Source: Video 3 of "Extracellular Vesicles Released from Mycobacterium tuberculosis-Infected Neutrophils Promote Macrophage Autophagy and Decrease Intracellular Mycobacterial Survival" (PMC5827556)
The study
The authors collect the extracellular vesicles (EVs) that human blood neutrophils release when left unstimulated or when stimulated with PMA, the bacterial-type peptide fMLF or Mycobacterium tuberculosis, compare the vesicles physically, and test what they do to macrophages from the same donor.

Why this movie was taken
It is one of four nanoparticle tracking recordings, one per condition. By file number and caption this is the fMLF condition (1 μM, EVs collected after 30 min); nothing printed in the frames confirms this. Neutrophils were removed by centrifugation, and the EVs were concentrated by ultracentrifugation and resuspended in filtered PBS, so no cells are filmed. The instrument is a NanoSight NS300; bright spots on the dark field are particles in liquid, and no fluorescent marker is stated for this assay. Single greyscale panel, 240 frames, described as 10 s of Brownian movement. No scale bar or clock.

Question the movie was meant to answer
How many particles are in the suspension, how do they move, and how uniform or varied are they?

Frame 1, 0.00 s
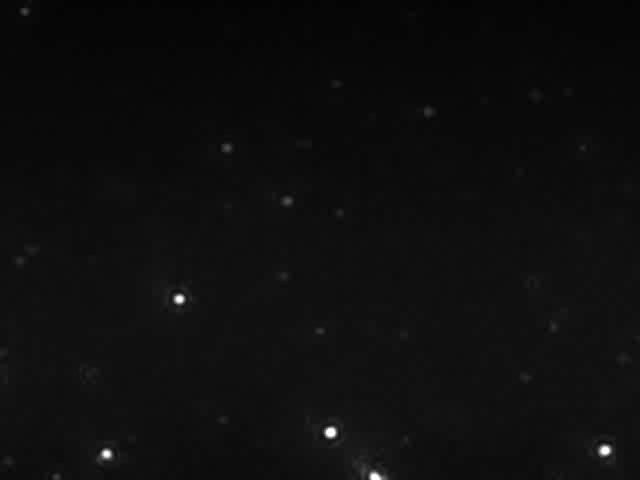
Neutrophils that sense fMLF, a mimic of bacterial N-formyl peptides, do so through formyl peptide receptors. From other work, this Gi-coupled signalling raises calcium and remodels cortical actin, and patches of plasma membrane bud off as ectosomes carrying surface and granule proteins. Smaller exosomes can also come from multivesicular bodies. Here the cells are gone, so the vesicles can no longer be made or taken up, and what remains is the released population in PBS. Water molecules should jostle each vesicle at random, small ones diffusing faster than large ones, so tracking their paths gives hydrodynamic size and counting them gives concentration.

At the start the suspension is sparse and well dispersed, with about five intensely scattering particles and some two to three dozen faint ones, mostly separated by wide stretches of liquid. Scattering rises very steeply with size, so the bright few are probably large vesicles or small clusters and the faint majority smaller vesicles, although focal depth and uneven laser illumination also alter brightness. The population therefore already looks varied. Nothing in this label-free view separates vesicles from co-pelleted protein aggregates, and a single frame cannot yet show how the particles move.

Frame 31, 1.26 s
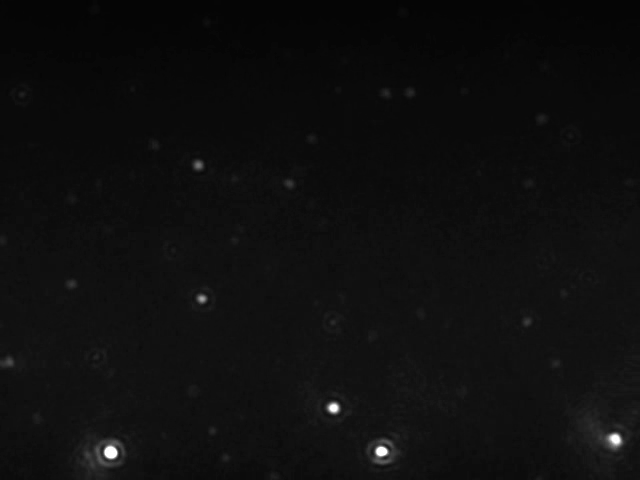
The vesicles are diffusing, each on its own path, as expected for membrane particles struck unevenly by water with no cell to move them. Neighbours wander in different directions: one bright particle moves sideways, another moves away at right angles to it, and a medium one near them goes the opposite way. That argues against flow as the main driver, though a weak shared drift could be hidden underneath. A faint particle travels about twice as far as the bright ones, which fits a smaller vesicle. A faint, ringed one ends fairly near where it began, yet its frame-to-frame steps are larger than those of any bright particle, so it is probably small too and slightly out of focus.

The scatterer that was cut by the lower border diffuses fully into the sampled volume by about 0.5 s. It and several other bright particles dim and brighten within tenths of a second while hardly moving, and two intermittently look two-lobed. They are probably irregular or clustered vesicles tumbling in the beam, or two particles overlapping in depth. Single-frame brightness is therefore a weaker guide to size than I suggested earlier. The number of bright particles stays near five, with no clear lasting aggregation.

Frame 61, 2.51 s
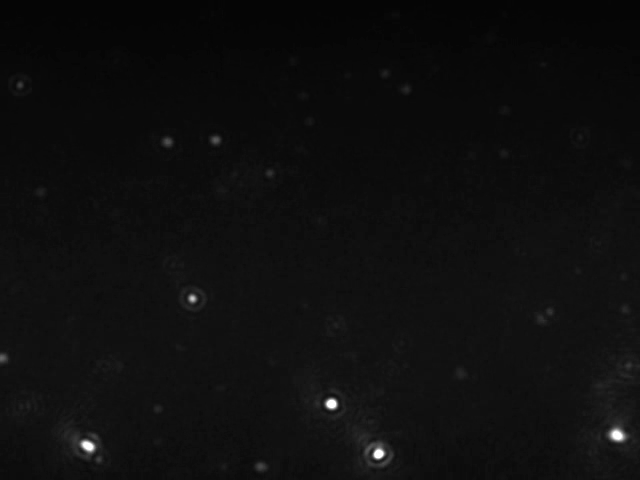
The vesicles continue a random walk on top of a slow shared drift. One bright particle strays aside and then returns almost to its starting point, so its net displacement understates how far it travelled, which is why size must be estimated from many short steps. Another bright particle drifts steadily sideways. Of 22 particles that could be followed throughout, 20 end higher and 19 further left, too many for chance, so weak convection or stage creep probably carries them all. The faint ringed one noted earlier ends almost where it was, but its steps remain larger than those of the strongest flickering particles, so it is still probably a small vesicle.

Two fainter particles approach from well apart until they nearly touch, yet they remain resolved. This is probably a chance encounter, perhaps at different depths, and is not evidence of fusion or clumping. Elsewhere, a faint particle brightens several-fold from one frame to the next near 2.3 s, almost in place, then halves briefly and recovers. Drift into focus should be more gradual, so rotation or interference between scattering parts is likelier. The apparent mix of bright and faint vesicles therefore partly reflects orientation and depth, as well as size.

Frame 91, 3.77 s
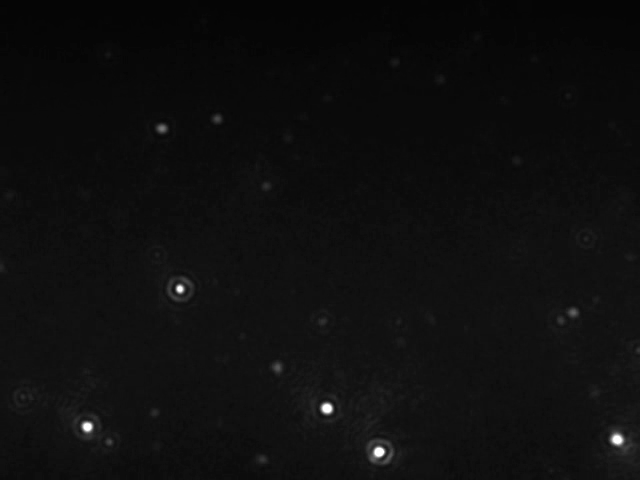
The vesicles still diffuse independently, with neighbours moving in opposite vertical directions, so a dominant shared flow remains unlikely. One faint, ringed particle travels much farther than the bright ones, so rings here report focus more than diameter.

The two faint particles that met earlier stay close through 3.77 s, briefly blurring into one spot, changing orientation and shifting the same way. Another faint pair separates clearly over the same interval. A loose doublet is therefore more plausible than I implied, but chance proximity is not excluded, and nothing shows fusion.

Three of the brightest particles intermittently dim or look two-lobed, then recover, while a fourth stays round and bright throughout, though saturation could hide smaller changes. Probably the steady one is compact and nearly spherical, and the others are irregular or clustered and tumbling. If so, the released particles vary in shape as well as size.

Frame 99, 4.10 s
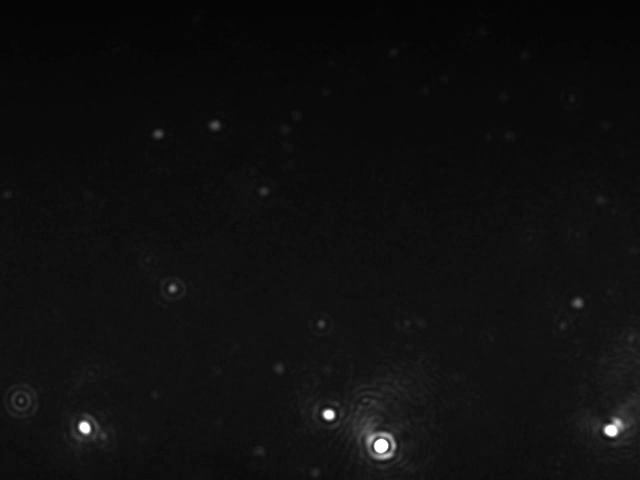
The vesicles keep diffusing separately, and the loose doublet I favoured now looks more like a chance encounter: the two faint particles blur together near 3.89 s, then end almost twice as far apart as at 3.77 s. Three moderately bright particles on the left shift the same way, which could be chance or weak local flow, but two neighbouring bright ones move in opposite directions.

The largest scatterers are probably tumbling. One becomes two-lobed near 3.93 s, then round and intense by 4.10 s. Two others also change outline, while the compact one beside the first changes little. Brownian rotation slows with the cube of size, so changes over about 0.1 s suit irregular particles several hundred nanometres across; a 100 nm vesicle should spin too fast to follow. They could be large ectosomes or vesicle clusters.

The fifth bright particle loses about 60% of its light within two frames, by 3.85 s, then fluctuates at roughly half its starting level with its ring still the same size. Rotation could cause this; so abrupt a loss fits a gradual drift in depth less well.

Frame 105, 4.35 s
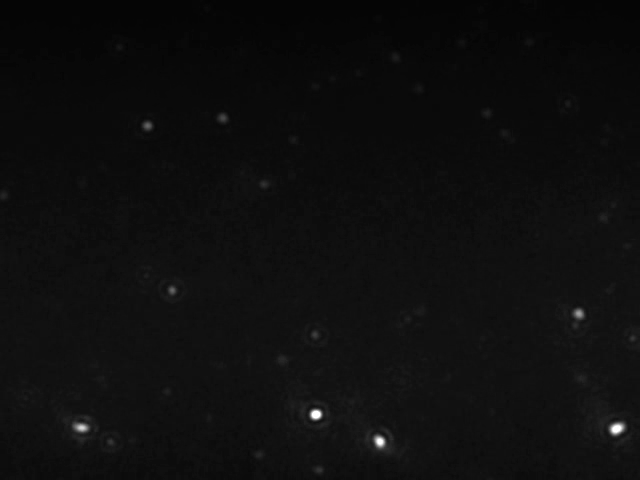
The large scatterers are probably still tumbling, now seen close to single-frame speed. The brightest one collapses to a faint two-lobed spot by 4.18 s, is intense again by 4.23 s and ends elongated, having hardly moved. Depth drift would rarely reverse so fast, so rotation of an irregular vesicle or cluster several hundred nanometres across is the better guess. Two other bright ones also alternate between single and two-lobed, while the compact one drifts sideways and stays bright.

The fifth particle flares at 4.14 s, stays fairly bright to 4.31 s and then halves by 4.35 s. Its ring fades with its core but keeps the same radius, so its focus has probably not changed and rotation is the likelier cause. The faint ringed particle at the far left also fluctuates: it drops at 4.18 s, partly recovers by 4.27 s and is nearly lost by 4.31-4.35 s.

A faint particle beside one bright tumbler moves clear of it, so they were probably not bound. Two of the left-hand particles I suspected of sharing a flow move apart sideways, weakening that idea.

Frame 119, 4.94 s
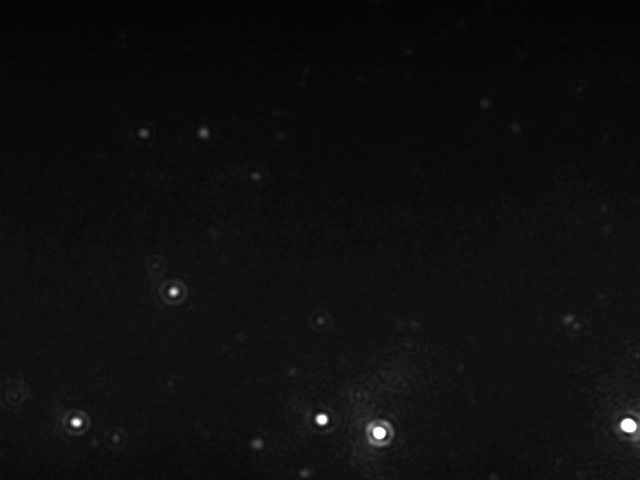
The large scatterers keep tumbling, and the fifth one now behaves like the others. It is bright by 4.39-4.44 s, dims at 4.52 s, is bright at 4.60 s, weaker at 4.77-4.85 s and bright again at 4.90 s, almost in place with its ring the same size. Repeated reversals strengthen rotation over drift in depth or light. The rightmost large particle passes from elongated to two-lobed, to rounded and intense, then dims sharply at 4.85 s and recovers, as an irregular vesicle or cluster could while turning. The compact one stays bright and nearly round, though saturation may mask small changes.

A medium particle at the right falls to less than a tenth of its brightness in one frame at 4.44 s, returns to about a third in the next and reaches about half its earlier peak at 4.77-4.81 s, so it flickers too. It remains near its steadier faint neighbour as their orientation changes. They could be loosely attached or merely overlapping; half a second cannot decide.

Translation remains independent: two upper-left particles approach each other while a third nearby moves the opposite way vertically. The faint ringed particle at far left returns at once at 4.39 s and is clear at 4.48-4.52 s before weakening again, so its fading does not mean it left focus.

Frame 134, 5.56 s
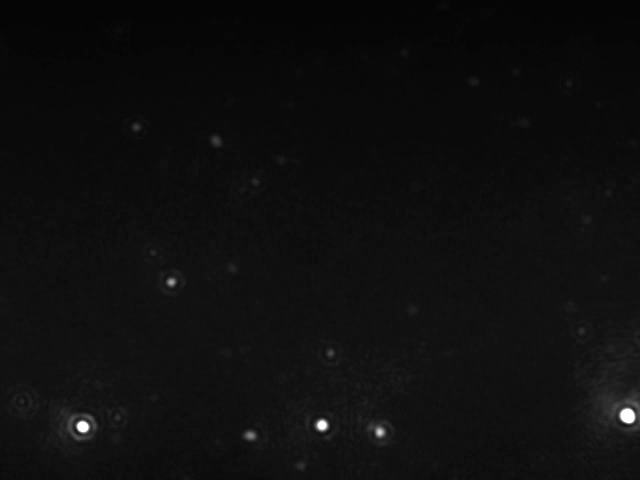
The large vesicles or clusters keep tumbling out of step, which makes rotation more likely than a flickering laser. The rightmost dims alone at 5.15 s; by 5.27 s it has recovered, while the leftmost and the one beside the compact particle have become faint and two-lobed. The latter flares by 5.36 s, shows a side lobe at 5.44 s, then fades, having barely moved. The compact particle stays bright and round. Since the start it has also diffused about three times as fast as these three flickering ones, so it is probably about a third of their diameter, and the released population probably differs in both shape and size.

Translation also remains independent. A faint ringed particle above the compact one travels several times farther than it, as a smaller vesicle would over many such steps, while a medium particle nearby moves the opposite way. The two upper-left particles that had been approaching now separate, a typical random-walk reversal.

The possibly attached pair on the right more than doubles its spacing, so stable attachment is unlikely and my earlier suspicion is weakened. The far-left ringed particle keeps fading and reappearing.

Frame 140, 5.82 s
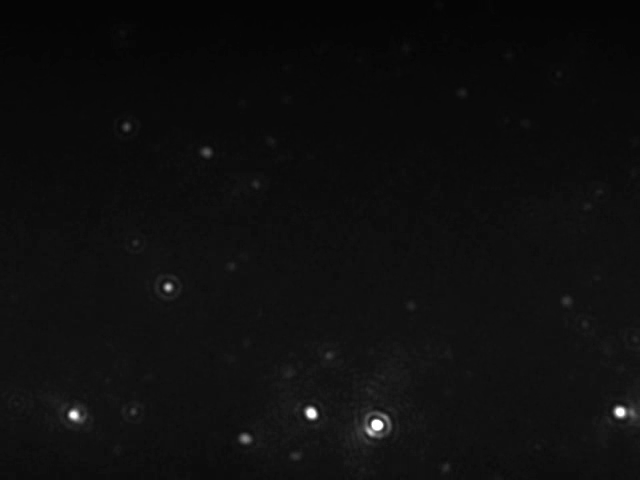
The weak shared drift shows again beneath the vesicles' random walk. All five large scatterers and about six in ten of the particles that can be followed move leftward, and about seven in ten move upward, while the fifth large one moves down and a faint ringed particle near the leftmost large one goes the other way sideways. Slow convection or stage creep probably carries them, although a quarter second could still mislead. Uncorrected drift would make vesicles seem faster and therefore smaller.

The irregular large vesicles or clusters keep tumbling out of step. The rightmost collapses to a faint smudge at 5.65 s, returns elongated, flares at 5.77 s and ends with a weak side lobe. The one beside the compact particle stretches, splits into two lobes at 5.73 s, then becomes one intense ringed spot. That sequence suits an object with two main scattering parts, such as a vesicle doublet, turning in the beam; its rapid recombination argues against actual splitting.

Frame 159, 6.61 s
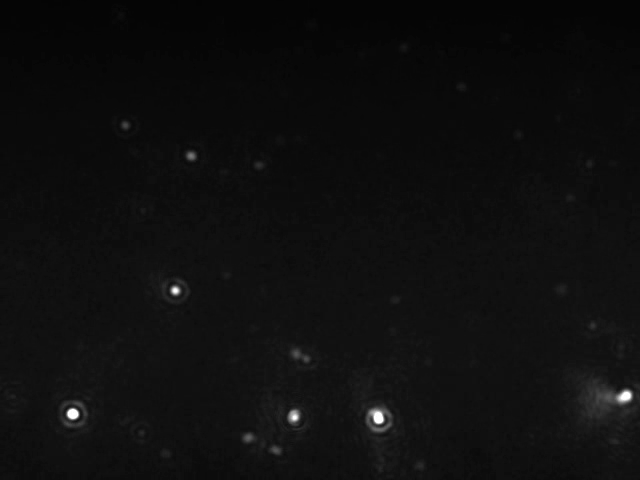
The vesicles diffuse mostly independently, with the weak drift still detectable only in the average. The fifth large particle now moves rightward and the leftmost hardly shifts, while the compact one goes left, mostly after 6.36 s. Yet three-quarters of the particles that can be followed end higher and somewhat more end left than right, so a slow shared movement persists underneath. Two faint ringed particles on the left travel farther than most large ones, in opposite vertical directions, as smaller vesicles would.

Two faint particles above the compact one close to about a third of their spacing but stay resolved, probably another chance meeting.

Tumbling continues: the leftmost large particle turns intense, collapses to two lobes by 6.36 s and recovers. Its counterpart beside the compact particle is mostly round and ringed from 6.19 to 6.53 s, apart from one dim, smeared frame at 6.44 s. The compact one itself dims from 6.53 s and looks uneven to 6.61 s, so it may be less spherical than I thought, or have shifted in depth. The intermittent haze beside the rightmost particle is probably stray scattered light, not released material.

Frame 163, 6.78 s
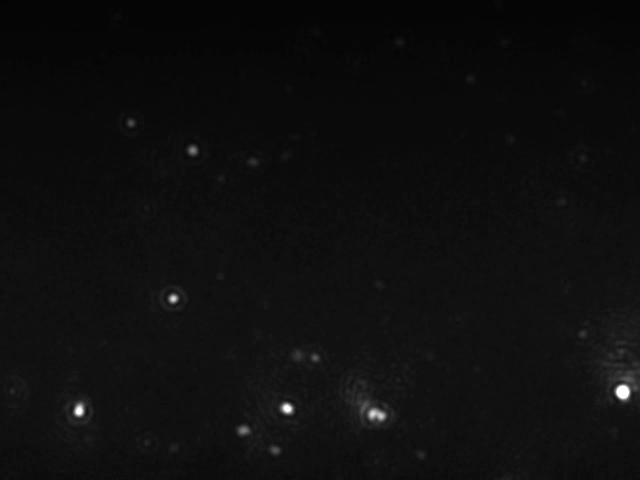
The large vesicles or clusters are still turning, and the one beside the compact particle gives the clearest sequence yet. It flares at 6.65 s, splits into two side-by-side lobes at 6.69 s, becomes one main spot by 6.74 s and is two-lobed again at 6.78 s, almost in place. Repeated recombination fits a tumbling doublet or irregular vesicle far better than splitting. The leftmost one changes from elongated sideways to elongated vertically in about 0.13 s, plausible for rotation at several hundred nanometres.

The compact particle regains a bright, round outline, so its dimming at 6.61 s was brief and lasting defocus is unlikely.

The faint pair above it overlaps at 6.69 s, then ends farther apart than it began, supporting a chance encounter. A faint particle to the pair's upper right travels two to three times as far as the large ones, as a smaller vesicle would. The compact and leftmost particles move oppositely sideways, giving no sign of uniform drift.

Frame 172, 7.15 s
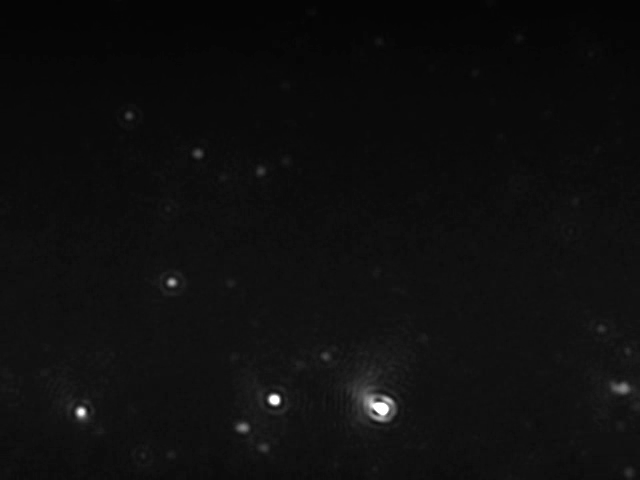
The large vesicles or clusters keep turning, and the one beside the compact particle changes state almost frame by frame. It goes from two lobes at 6.78 s to an intense, tilted, ringed spot in the very next frame, is single at 6.95 s, collapses to a dim curved patch at 7.03 s, is single at 7.07-7.11 s and is elongated by 7.15 s, nearly in place. The rightmost, intense at 6.95 s, collapses by 7.03 s and stays dim and stretched sideways to 7.15 s, so it probably holds a weakly scattering orientation for longer. The compact particle stays bright and round while drifting up and left.

The faint pair above it keeps separating, which again fits a chance encounter. Its left member nearly vanishes at 6.82 s, returns in the next frame, nearly vanishes at 7.03 s and partly returns, while the other stays steady. So quick a reversal fits a fluctuating scatterer better than loss of focus, so small vesicles may flicker too.

As the rightmost particle's glare subsides, a faint ringed neighbour stands out above it. Strong scatterers can therefore hide small vesicles, and weak moments hide others, so a single-frame count underestimates the small ones.

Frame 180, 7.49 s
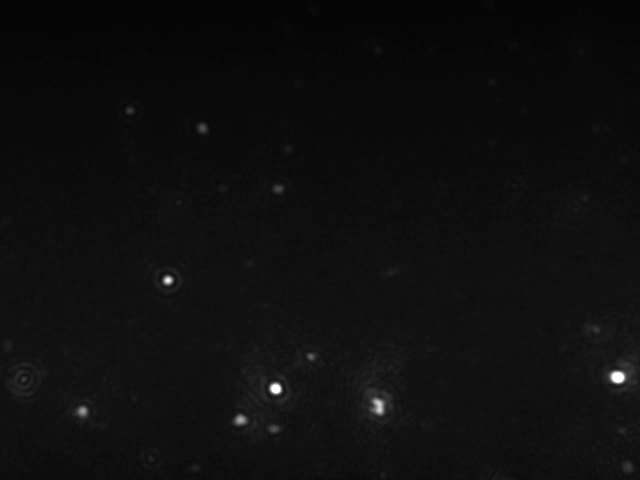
The vesicles keep diffusing independently. Of the two medium particles at upper left, one moves up and the other down and to the right, which a single shared flow cannot explain. The compact particle and the two smaller ones below it all move upward, the lower of these farthest, so a weak local drift there remains possible.

The large scatterer beside the compact one keeps tumbling: it is one ringed spot at 7.20 s, two lobes at 7.24–7.32 s, an irregular faint patch at 7.36 s, intense again at 7.41–7.45 s, then uneven. My simple doublet may be too tidy: this could be an irregular cluster, and because laser light interferes, lobes need not match separate vesicles. The rightmost has left its dim state by 7.20 s but falls back to two faint lobes at 7.41 s and is bright again by 7.45 s, so it revisits weakly scattering orientations.

At far left, a multi-ringed particle grows clearer from 7.20 s. It is probably a vesicle or aggregate well out of focus, bright enough to show through its blur, so the sampled population includes particles at different depths.

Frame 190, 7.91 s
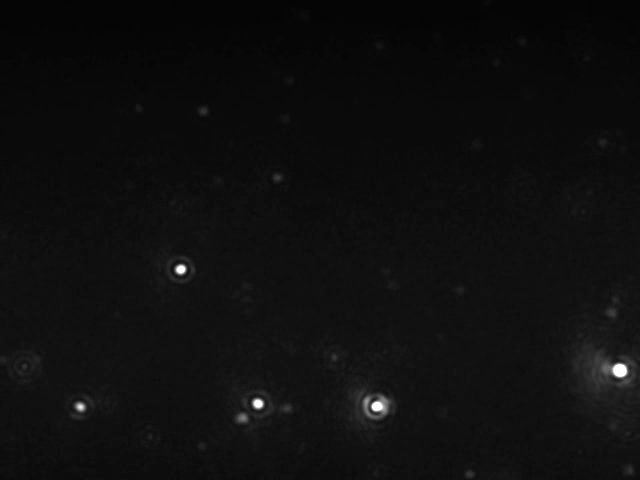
The vesicles diffuse independently in detail, but about three-quarters of those that can be followed end higher, so the slow shared upward drift continues underneath. The compact particle goes against it, down and left, mostly from about 7.62 s, while the smaller one just below it moves up and to the right and the other stays nearly in place. A faint particle enters at the lower edge by 7.62 s and stays, a reminder that vesicles cross the borders of the sampled volume and the count fluctuates.

The rightmost large scatterer keeps tumbling: it stretches diagonally by 7.62 s, becomes dim and two-lobed at 7.82 s, then is round and intense by 7.91 s. The irregular one beside the compact particle is a single spot at 7.57–7.62 s, two-lobed at 7.66 s and again, more strongly, at 7.74 s, and single by 7.82 s, so it keeps turning rather than settling in one orientation.

The far-left multi-ringed particle almost vanishes by 7.70 s and returns with its rings intact, so its changing clarity probably reflects rotation more than depth movement.

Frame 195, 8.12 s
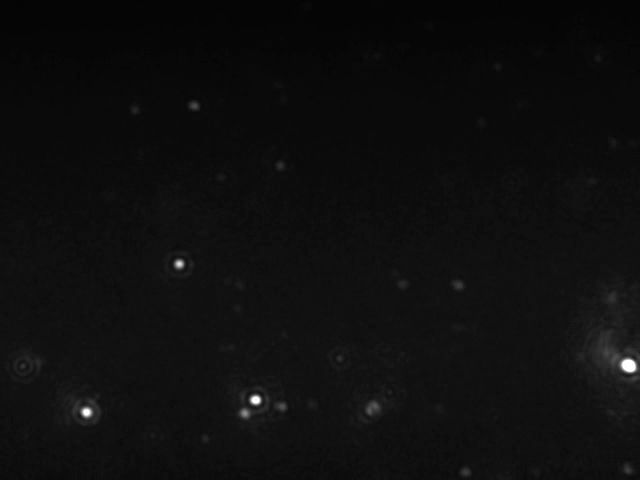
The large vesicles or clusters keep tumbling, and the irregular one beside the compact particle shows how abruptly a stable-looking state can end. It stays a single ringed spot, nearly constant to 7.99 s and slightly weaker at 8.03 s, then collapses to a dim, uneven patch by 8.08 s and is dimmer still at 8.12 s, almost in place. The single spot was therefore a temporary orientation, not a merger of its parts. Its neighbours change out of step: the leftmost shows two stacked lobes at 7.99 s and becomes intense by 8.03 s, while the fifth dims and partly recovers.

The compact particle stays bright as its two smaller companions close in slightly, yet all three remain resolved, so attachment is not shown. The two upper-left particles move left while a medium one nearby moves up and slightly right, still favouring independent diffusion. The rightmost large one wanders toward the border of the sampled volume. A faint particle left of it nearly vanishes, then brightens by 8.08 s; it probably moved in depth or rotated, though it could be a different vesicle.

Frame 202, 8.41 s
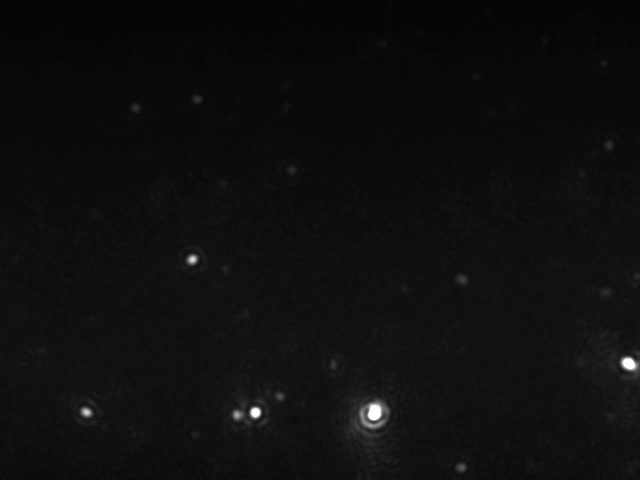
The irregular vesicle or cluster beside the compact particle turns from its weakest scattering state to about its strongest, almost in place. It is a dim, uneven patch at 8.12 s, a small single spot at 8.16 s and intense and ringed by 8.20 s; it weakens at 8.28 s, stretches vertically by 8.33 s, and by 8.41 s outshines every other particle. A gain this large within 0.3 s cannot mean growth, since nothing here adds membrane; rotation remains the best guess, perhaps with a small depth shift. The fifth particle similarly dims at 8.16 s and recovers by 8.20 s.

The compact particle moves down while its right companion moves up and its left one moves left. The left pair swings from diagonal to side by side at nearly constant spacing, as a loosely bound pair might, but independent diffusion could produce that over so short a time. Elsewhere the fifth particle and a medium one above it move right, while the leftmost hardly shifts, again arguing against uniform flow.

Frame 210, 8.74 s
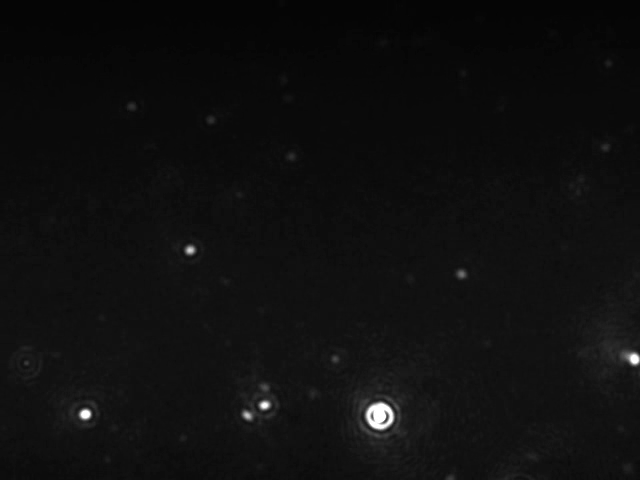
The irregular vesicle or cluster beside the compact particle keeps tumbling nearly in place, again switching abruptly between strong and weak scattering. It is a round ringed spot from 8.45 to 8.62 s, strongest at 8.49 and 8.62 s, falls in one frame to a small weak spot at 8.66 s, becomes an uneven, tilted smear at 8.70 s and by 8.74 s is a dazzling spot inside a thick ring. That ring is probably diffraction around a saturated scatterer, not a membrane around a lumen. Leftmost, another large particle stretches and flares by 8.58 s, then is round by 8.70 s.

The compact particle and its left companion shift right together and tilt back to diagonal at nearly the same spacing, so a loosely bound pair gains some support. The right companion moves oppositely, closing in above the compact particle but staying resolved. The compact particle itself now looks slightly elongated, so "compact" may overstate its symmetry.

Of the two upper-left particles, one travels well down and right while the other barely shifts, as independent diffusion predicts.

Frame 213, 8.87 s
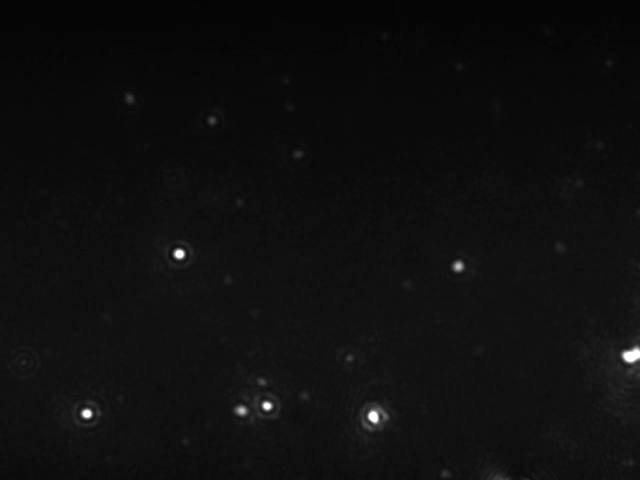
The loosely bound pair I favoured last time now looks more like two independent vesicles. The compact particle and its left companion swing back to side by side, but their spacing grows over successive frames, by about a third overall. The upper companion also moves off after its close approach. The compact particle is round again by 8.79 s, so its slight elongation was brief.

The irregular vesicle or cluster beside them keeps tumbling. Its thick ring weakens by 8.79 s, returns broken and tilted at 8.83 s, then shrinks to a spot with a side lobe. This uneven ring is probably diffraction from an asymmetric scatterer. The rightmost one falls to two dim lobes at 8.79 s, flares round at 8.83 s and ends elongated. A medium particle also dims and recovers, so such fluctuation is not limited to the largest, though depth could contribute.

A faint ringed vesicle moves right while its faint neighbour goes left and the leftmost large one hardly shifts, consistent with independent diffusion.

